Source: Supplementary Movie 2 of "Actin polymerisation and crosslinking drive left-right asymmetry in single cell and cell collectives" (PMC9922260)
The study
The authors culture human foreskin fibroblasts (HFF) on fibronectin micropatterns, either as single cells on small circles or ellipses or as groups on rectangles. They measure how actin fibres or whole cells are oriented, and test what actin-associated proteins and actin drugs do to this.

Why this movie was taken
It is part of the basic description of cell groups in confinement. It shows untreated control HFF cells on one rectangular fibronectin island, 300 × 600 µm, with the long side vertical in the frame; the surface around it is passivated to prevent attachment. Imaging is phase contrast in a single panel, with no fluorescent marker. Frames are 2 h apart over 56 h, with the time in hours printed at top left. No scale bar is visible in the frames seen; the rectangle itself gives the scale.

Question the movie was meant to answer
How do the cells fill the rectangle over time, and how are they oriented relative to its long axis and to each other?

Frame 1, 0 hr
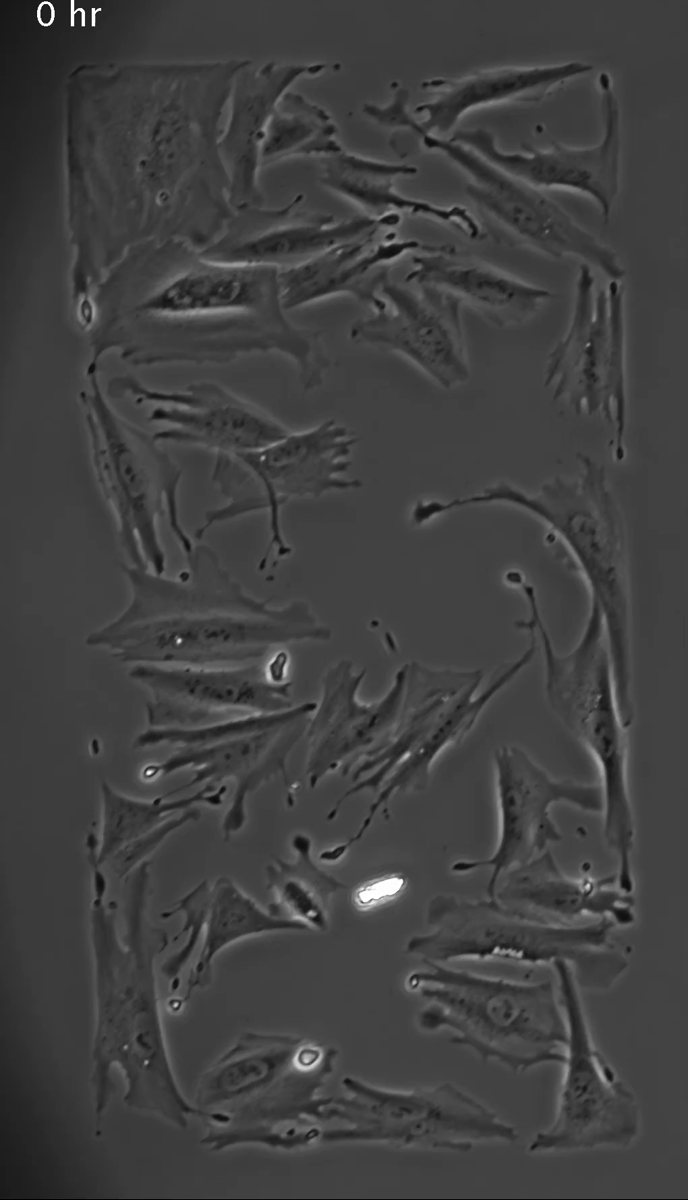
Human foreskin fibroblasts are crawling, contractile cells that grip fibronectin through integrin adhesions. Actin polymerisation pushes flat lamellae outward, while myosin-driven stress fibres pull between adhesions and stretch each cell into a spindle. Where the coating ends, adhesions cannot form, so the border acts as a guide. In other crowded fibroblast cultures, division and mutual steering turn such spindles into aligned, nematic-like domains. This experiment asks whether that happens here, and whether the shared direction follows the long axis or tilts consistently to one side, which would reveal a left-right bias. Phase contrast shows cell bodies and outlines, so actin organisation must be inferred from cell shape.

At 0 h the cells are attached and well spread but far from confluent: a few dozen leave roughly a third of the fibronectin bare, especially in the centre. Concave edges between pointed anchorages indicate contractile tension, and thin, knob-ended tails are probably rear processes slow to release. Several cells along the long sides already lie parallel to the border, and one broad cell fills a corner squarely. Inside, cells point many ways, but more lie across the rectangle than along it: their mean axis is about 80° from the long axis, with weak agreement. The interior therefore starts with a slight crosswise bias, opposite to what the long borders impose, perhaps left from seeding and spreading. The very bright compact body is probably a rounded cell, dividing or dying, or debris.

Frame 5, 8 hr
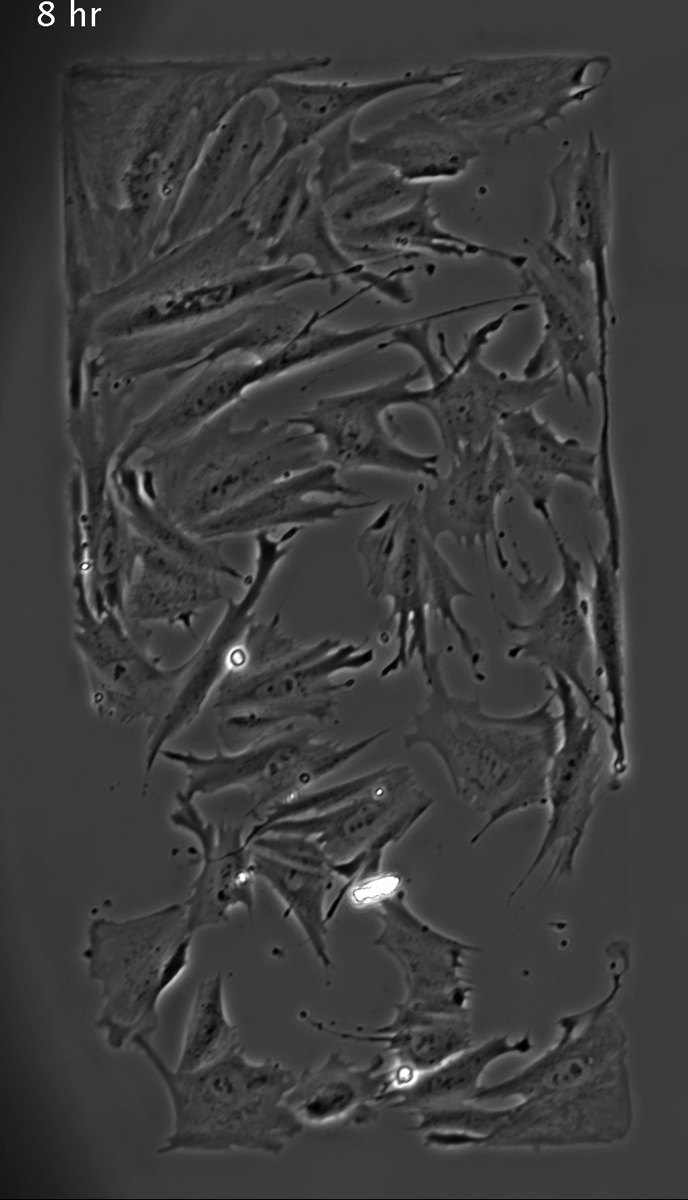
The fibroblasts are still crawling and spreading: repeated protrusion, adhesion turnover and rear retraction move cells over the island within a few hours, so the pattern has not settled. Covered area rises from roughly 63% to 77%, mostly in the upper centre, while the lower third stays patchy, with fibronectin newly exposed beside both long borders. Because I cannot identify a division at 2 h sampling, spreading and migration probably account for most of this gain.

In the upper half, on the left, cells that lay mostly across the rectangle now form a roughly parallel group tilted up to the right, clearest from 6 h. Some of this order comes from resident cells turning in place: one large cell by the left border, recognisable from 2 h by two unequal nuclei with small bodies between them, lay almost straight across at 0 h and now slopes up to the right with its neighbours. Crowding and contact guidance probably favour this packing. Along the right border, thin cells stretch lengthwise, and cells just inside it point differently, so order remains local. One early patch cannot establish a left-right bias.

The very bright body has kept its place and shape for 8 h, so it is most likely debris, not a dividing cell.

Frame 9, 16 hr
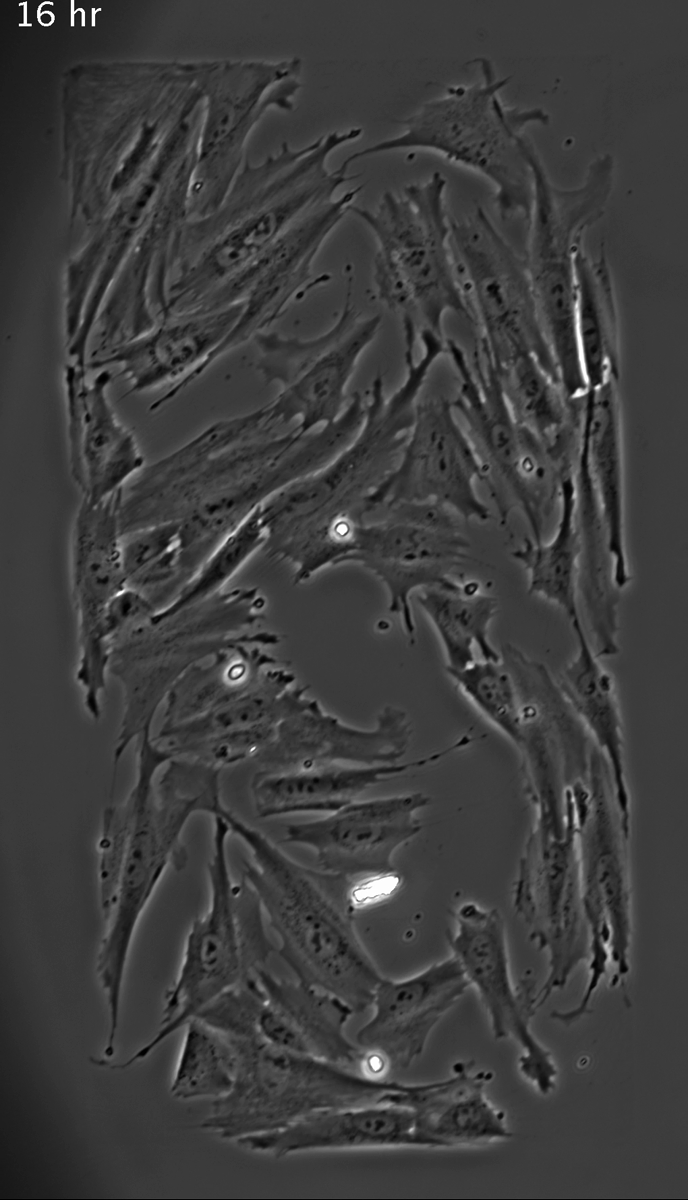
The fibroblasts are still migrating, and two competing groups have replaced the early crosswise bias. Along the right side, cells that were ragged and mixed in direction at 8 h now form a lengthwise band several cells wide, building from about 12 h. Probably the border aligns the outermost cells, and contact with these elongated neighbours steers the next ones. The left-hand group keeps its tilt up to the right, roughly 40–55° from the long axis, while cells in the upper right half lean slightly the opposite way. The two groups meet in a chevron near the midline. Their directions, with crosswise cells lower down, largely cancel, so each group is ordered but the interior as a whole has lost most of its common axis.

Coverage remains incomplete at about 80%: cells have left both right-hand corners, and the central gap shifts without closing. At 14 h a bright, two-lobed, knobbly body appears by the right border. By 16 h it is gone and its site is mostly bare, with spread cells only beside it. Late division with blebbing or a dying cell that detached would both fit; 2 h sampling cannot decide.

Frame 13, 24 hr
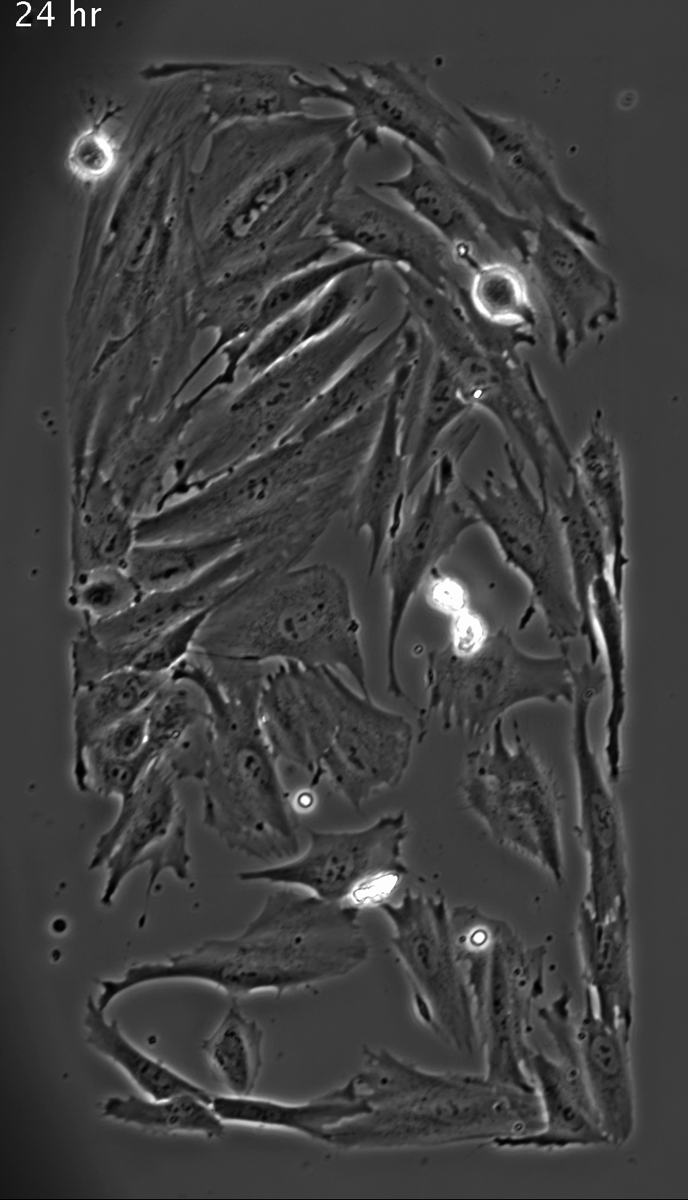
The fibroblasts are now probably proliferating as well as migrating. A haloed cell lifts into a tethered oval at lower left at 18 h; rounded, bright cells appear beside the left border and at lower right at 20 h, and two with long tethers at lower left at 22 h. Each of these is gone from its place by the next frame, which fits brief mitotic rounding, when adhesions loosen while retraction fibres hold the cell. At 24 h there are more: one rounded cell near the upper left corner, one in the upper right, and a bright touching pair right of centre that looks like late cytokinesis, although death is not excluded.

In the upper left, the tilted cells close their gaps and pack into a larger aligned domain, nearly lengthwise at the border and more oblique inward. Cells on the right still lean oppositely, so the chevron persists.

Elsewhere order is fragile, and the interior as a whole passes through its least ordered stage: the crosswise bias of the first hours has gone, but no lengthwise axis has replaced it. The central gap fills by 22 h with upright cells, then partly reopens. The right-hand band I described at 16 h was not stable; it is now a strip one or two cells wide. The lower left remains sparse, with several cells along the bottom edge.

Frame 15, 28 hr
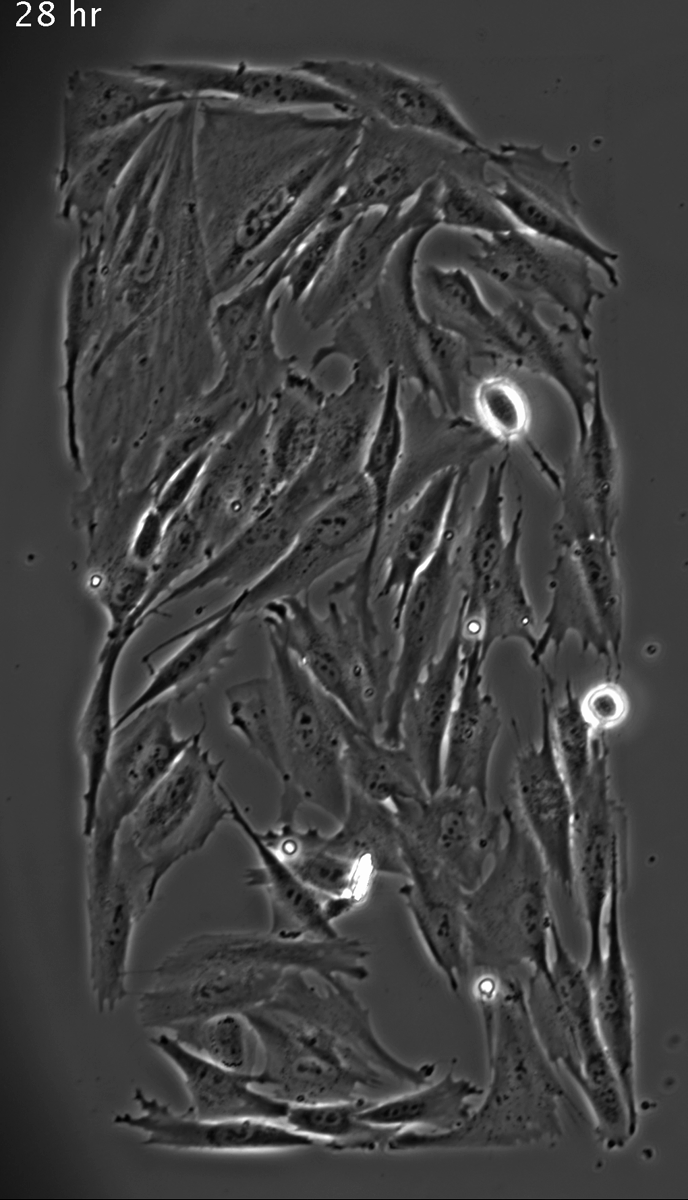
The fibroblasts are still rounding up and respreading, and more of the middle is now aligned close to the long axis. All the rounded cells seen at 24 h, including the touching pair, are gone by 26 h; slender, nearly parallel cells then occupy the pair's site, probably including its daughters, though I cannot trace them. Two new rounded cells appear at 28 h, an oval one right of centre and a tethered one at the right border, probably in mitosis.

Spindles now fill much of the central gap, standing upright or leaning steeply up to the right. Cells along the lower left border, ragged at 24 h, are stretched lengthwise, consistent with border guidance. Density probably helps, since neighbours leave less room to lie across.

Order remains patchy: the upper-left domain has loosened around a new gap, upper-right cells keep their opposite lean, and cells at the bottom lie mostly crosswise along the short edge. The chevron therefore persists near the top, without one shared tilt.

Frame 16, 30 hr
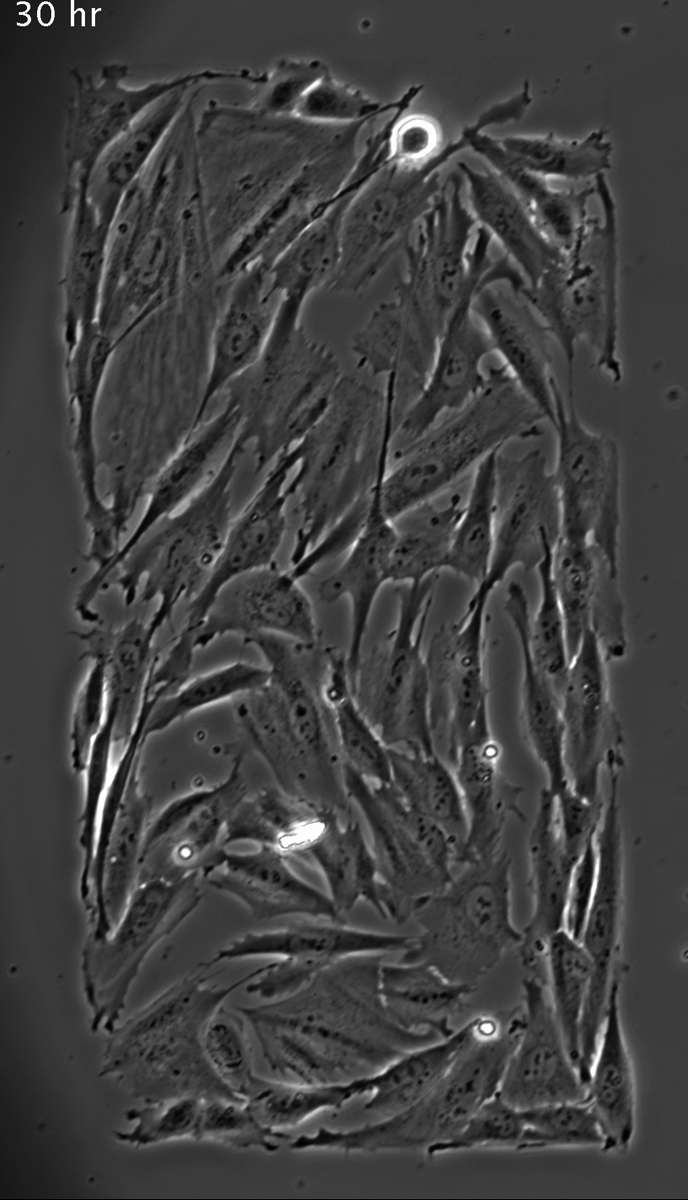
The fibroblasts are closing the lower bare area by spreading and moving into it, with little gain in lengthwise order there. The broad cell right of centre now meets a crosswise spindle and wide, flat cells from below, leaving only a small pocket. Open fibronectin probably lets lamellae advance in whatever direction space allows, so filling need not produce alignment. A narrow gap persists between the central cells and the right-hand strip, where closely packed spindles remain lengthwise.

Both rounded cells seen at 28 h have gone. Spread cells occupy their sites, consistent with mitotic exit, though I cannot identify daughters. Another rounded cell, with long tethers, appears near the top edge and is probably entering or in mitosis.

Right of centre, a broad cell now leans up to the right, extending that tilt past the midline. Cells nearer the upper right still lean oppositely, so the chevron remains.

The brightest body has shifted and turned, probably as debris carried by moving cells.

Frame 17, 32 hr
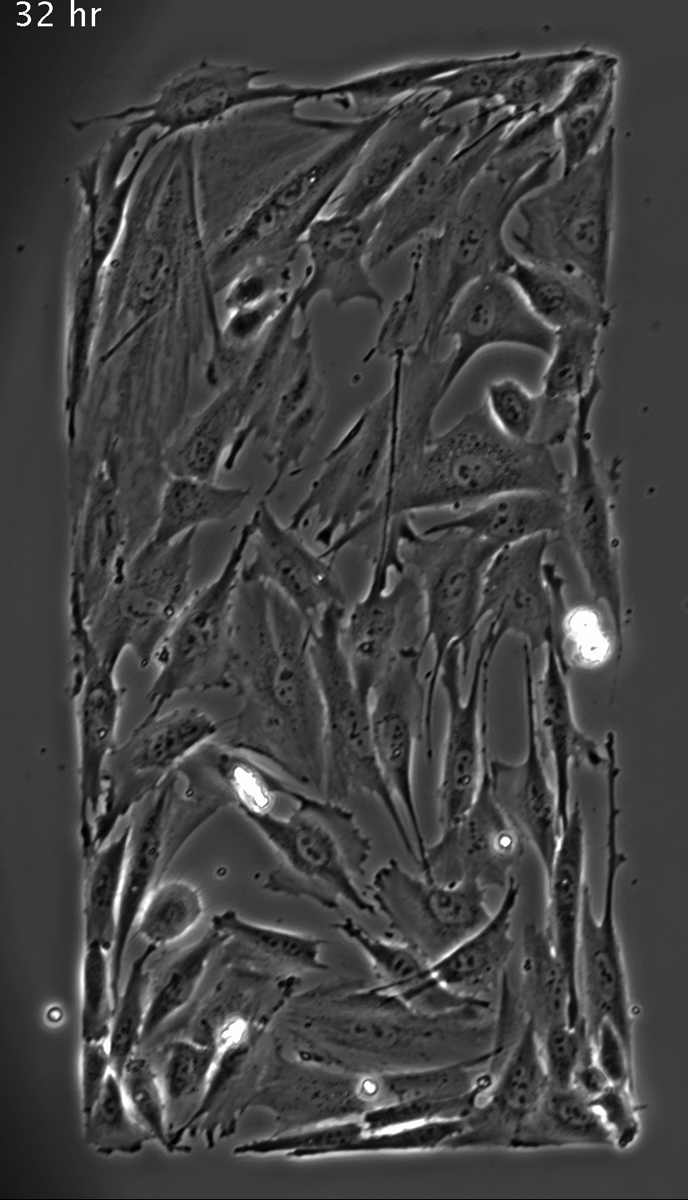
The fibroblasts are extending the up-right tilt across the top of the island, and the chevron I described there is breaking down. Several spindles right of the midline now lean up to the right, toward a corner that cells have newly filled, while the oppositely leaning group has broken into mixed shapes around a fresh gap. Contact with the neighbouring tilted domain probably turned or displaced them, but one island over 2 h cannot show a left-right bias.

The lower bare area has reopened, so the closure I saw at 30 h was temporary; cells bordering it have pulled back or moved on, and those at the bottom still lie mostly crosswise.

The tethered cell at the top edge is gone, with elongated cells along that edge. A close pair of compact cells in the upper left is probably newly divided. At lower left, a rounded cell fringed by fine fibres is entering or leaving mitosis. The bright body at the right border could be dividing or dying.

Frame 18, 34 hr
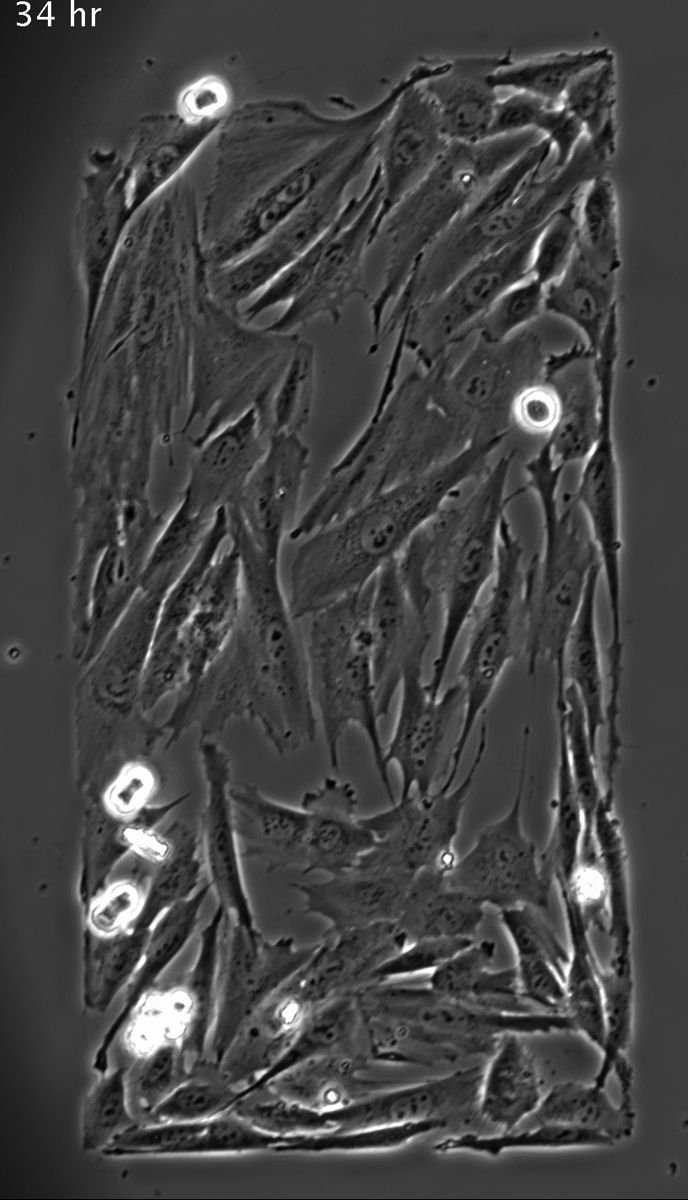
The fibroblasts are dividing more visibly than in any earlier frame. Four have rounded up: one on the top edge where a spread cell lay at 32 h, one in the upper right beside or from a compact cell, and two along the lower left border. Dark internal bars, dumbbell-like in one of the border cells, are probably condensed chromosomes, fitting metaphase or anaphase. A knobbly bright cluster lower down looks more like blebbing, so that cell may be dying, though late division could also look like this. The compact pair has gone and spread cells occupy its site, consistent with respreading daughters.

The up-right tilt now runs from the upper left through the centre into the upper right, where spindles pack in parallel and one gap has filled. Mutual contact probably carries this alignment, with rounding loosening it locally. The right-hand strip stays lengthwise, the bottom cells mostly crosswise, and the lower gap open.

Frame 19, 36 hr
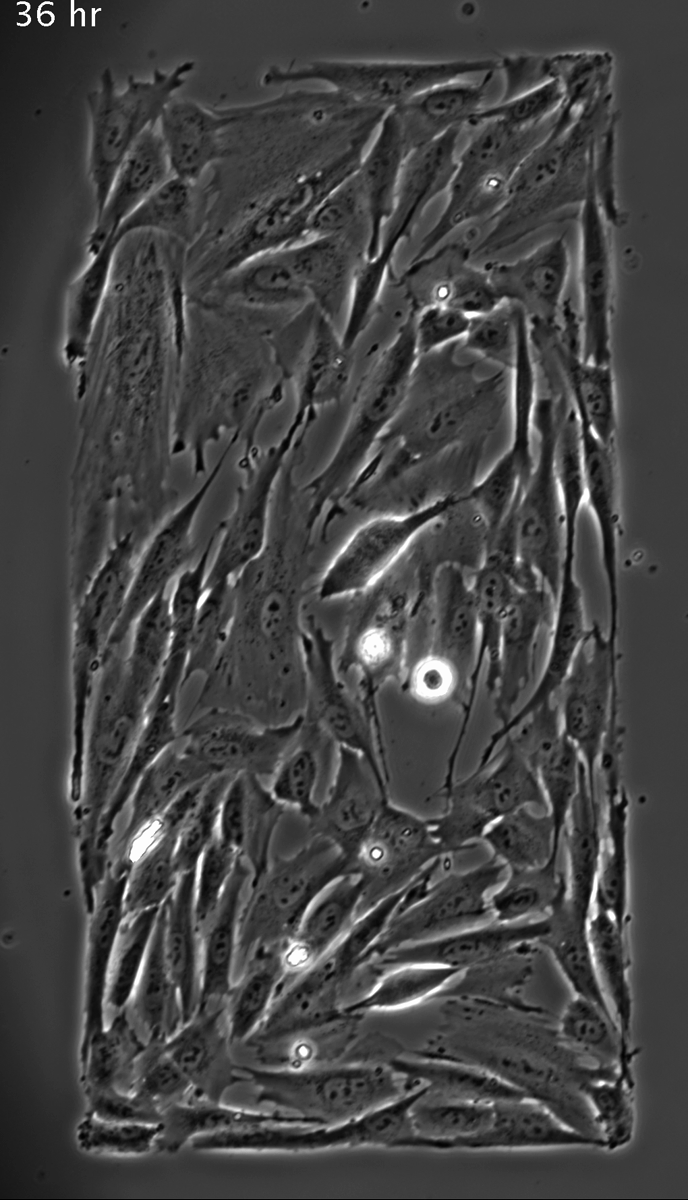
The fibroblasts have completed a wave of rounding in the lower left, and the cells now there pack into the tightest aligned group yet in that region. Both dividing border cells are gone, and slender spindles stand side by side, steep at the border and tilting up to the right further inward. They probably include daughters, whose crowding leaves little room to lie crosswise. The knobbly cluster has also gone, with spread cells in its place; this favours late division over the death I suggested, though detachment remains possible.

The upper-right rounded cell has left a knot of compact cells, plausibly daughters respreading. The bright body at the right border is gone from its site, fate unknown.

Cells have filled much of the lower gap, leaving a smaller opening under the central cells. There, one smooth cell has rounded, probably for mitosis, beside a grainier bright body that may be dying. The up-right tilt now reaches the lower half, but bottom-edge cells stay crosswise and the right-hand strip lengthwise.

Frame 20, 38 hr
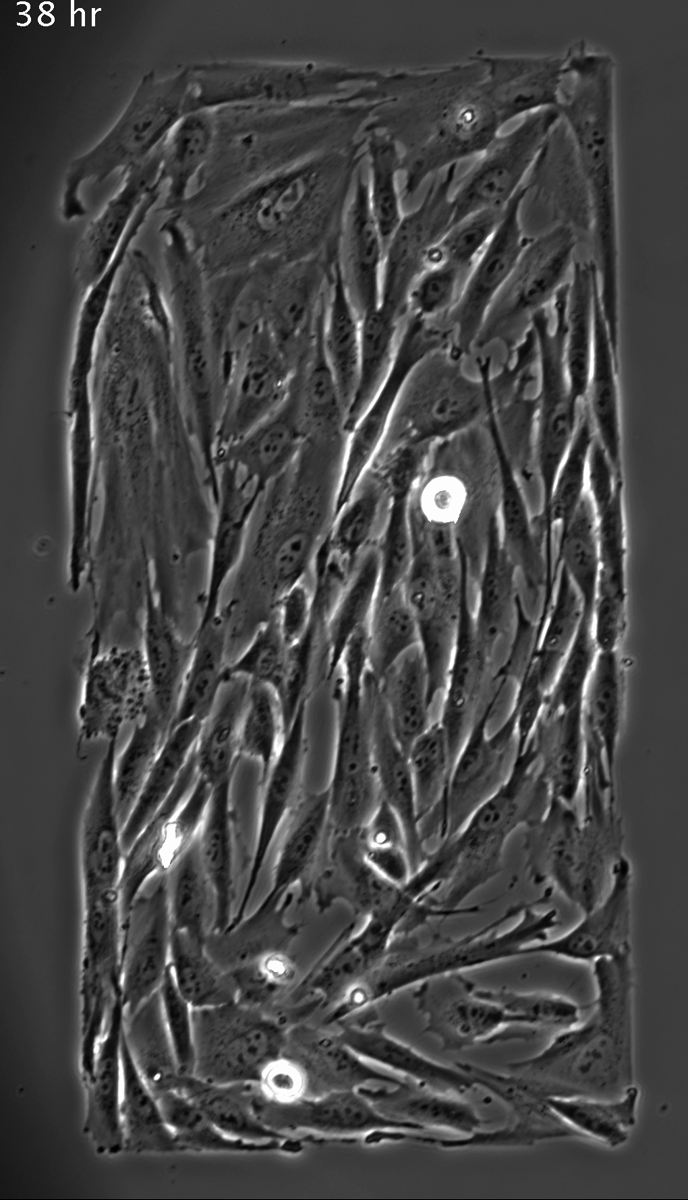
The fibroblasts have closed the central opening and packed into the broadest near-lengthwise domain so far. Where wide, flat cells and bare fibronectin lay at 36 h, slender spindles now stand side by side, upright or leaning steeply up to the right, and they join the right-hand strip. Inward migration and recent divisions probably both raised the density, so that neighbours confine one another to a shared axis; thin slits remain between them.

The smooth rounded cell and its grainy neighbour have both left their sites, which elongated cells now occupy. That fits mitotic exit for the first, but leaves the second's fate open. New rounded cells right of centre and near the bottom are probably in mitosis. A coarsely granular cell at the left border may be stressed or dying.

Order still fades toward the ends: a gap has opened at lower right around crosswise cells, while at the lower left corner some cells now lie along the long border. The shared lean is weaker where cells stand upright.

